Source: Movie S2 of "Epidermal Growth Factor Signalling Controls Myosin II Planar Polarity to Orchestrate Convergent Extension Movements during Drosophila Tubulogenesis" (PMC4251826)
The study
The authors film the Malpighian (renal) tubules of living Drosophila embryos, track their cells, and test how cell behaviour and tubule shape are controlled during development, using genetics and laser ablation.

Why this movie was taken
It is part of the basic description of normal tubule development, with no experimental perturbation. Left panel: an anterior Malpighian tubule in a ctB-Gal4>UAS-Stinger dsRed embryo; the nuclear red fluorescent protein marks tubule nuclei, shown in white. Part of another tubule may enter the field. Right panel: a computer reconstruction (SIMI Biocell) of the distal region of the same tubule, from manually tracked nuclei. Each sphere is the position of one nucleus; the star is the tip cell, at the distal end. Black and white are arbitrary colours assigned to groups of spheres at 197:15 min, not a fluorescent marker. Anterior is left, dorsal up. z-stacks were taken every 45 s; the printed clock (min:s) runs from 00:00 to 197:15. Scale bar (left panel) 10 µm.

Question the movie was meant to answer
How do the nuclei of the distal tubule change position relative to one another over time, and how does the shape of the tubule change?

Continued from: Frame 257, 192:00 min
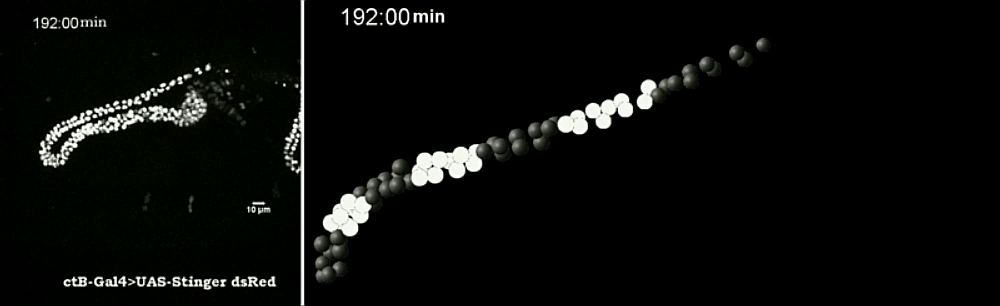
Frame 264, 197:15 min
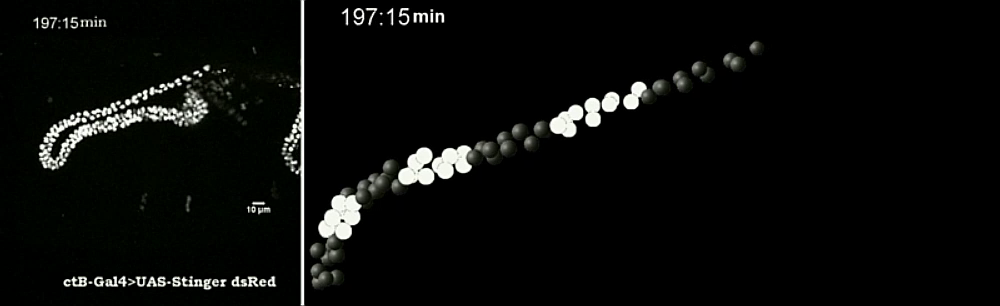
The distal tubule advances anteriorly almost as a unit, with its elongation stalled over these last five minutes. The last plotted nucleus near the tip moves anteriorly about as far as the bend, so the span between them hardly changes; the interval is too short to tell a pause from an end of extension.

Local rearrangement continues. The bend's white group, which had begun to open, settles into two files along the local axis, but it becomes neither slimmer nor longer. That alignment fits intercalation reaching this end, though tilt or roll could help line the nuclei up. The middle group instead splits into two clusters from about 195:45 as a dorsal nucleus protrudes, widening it locally, so slippage need not lengthen the tube at once.

Across the movie, a compact distal cluster becomes a slender rod about four times longer, with groups keeping their order. This supports convergent extension by local neighbour exchange, although nuclei alone cannot show junctional changes or their forces.

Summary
The fly's developing renal tubule lengthens by redistributing cells from around its circumference into its axis. At 00:00 the distal nuclei form a short, thick cluster; a turned view of the same reconstruction shows two neighbouring groups as rings of roughly eight or more nuclei around the lumen. Lengthening begins slowly by 24:45, and narrowing is clear by 49:30. Extension slows until about 62 min while bend and tip advance together, then continues at roughly 5–13% per interval, often greatest toward the tip. The leading bend advances anteriorly faster than the tip, and the tubule becomes a hairpin by 107:15. From about 136 min the last plotted nucleus near the tip lags far behind, and late on the hairpin end hooks ventrally. Elongation stalls in the last five minutes, but a longer recording of the same tubule shows the bend advancing again from the nearly still tip within minutes, so this is a pause. By 197:15 the tracked region is roughly four times its starting length and about half as wide. Nuclei slip locally between neighbours, often reversibly, while groups keep their axial order. Other work in extending epithelia links such exchange to polarised myosin II, which is not visible here.

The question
Nuclei in the distal tubule move from rings and clumps several across into staggered rows strung along the axis. Neighbours separate and realign, but long-range mixing is not seen. The tubule changes from a short, stout hook into a long, slender hairpin. Comparing 00:00, 84:00, 129:45, 156:00 and 197:15 shows this clearly: short bands that overlapped in this view become elongated successive segments. The movie therefore answers the descriptive question clearly. It answers only partly how this happens. Convergent extension by intercalation is the best fit, and a companion reconstruction following individual surface nuclei shows some inserting between neighbours. Rolling, bending and cell stretching still contribute uncertainly here, and junctions, hidden nuclei and forces cannot be read from this view.

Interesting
1. The tip end lags while the bend advances, and the tip cell moves forward unevenly, for example quickly at about 50–62 min and hardly at about 81–90 min. In other anterior tubules the tip cell grips successive alary muscles, and ablating it lets the tubule run farther forward and loosens the loop (PMC3898071). Anchorage is therefore the likely cause, though no muscle is visible here. Filming tip cell and muscle together would show whether each advance follows a release.

2. Narrowing is uneven. The region near the tip becomes a sparse chain, while the bend group stays broad to the end, even as its nuclei form two files. Distance from tip-derived signals could set the timing, or the hairpin turn could delay narrowing. I am fairly sure of the pattern and unsure of the cause. Membrane and myosin imaging along the tube, with the tip signal moved or blocked, could separate these.

3. Local arrangements often reverse: files and gaps form, then dissolve, while overall length rises. Extension may be a biased balance of forward and backward exchanges. I am moderately sure, because a roll could mimic some reversals. Three-dimensional junction tracking would count true exchanges and their direction.

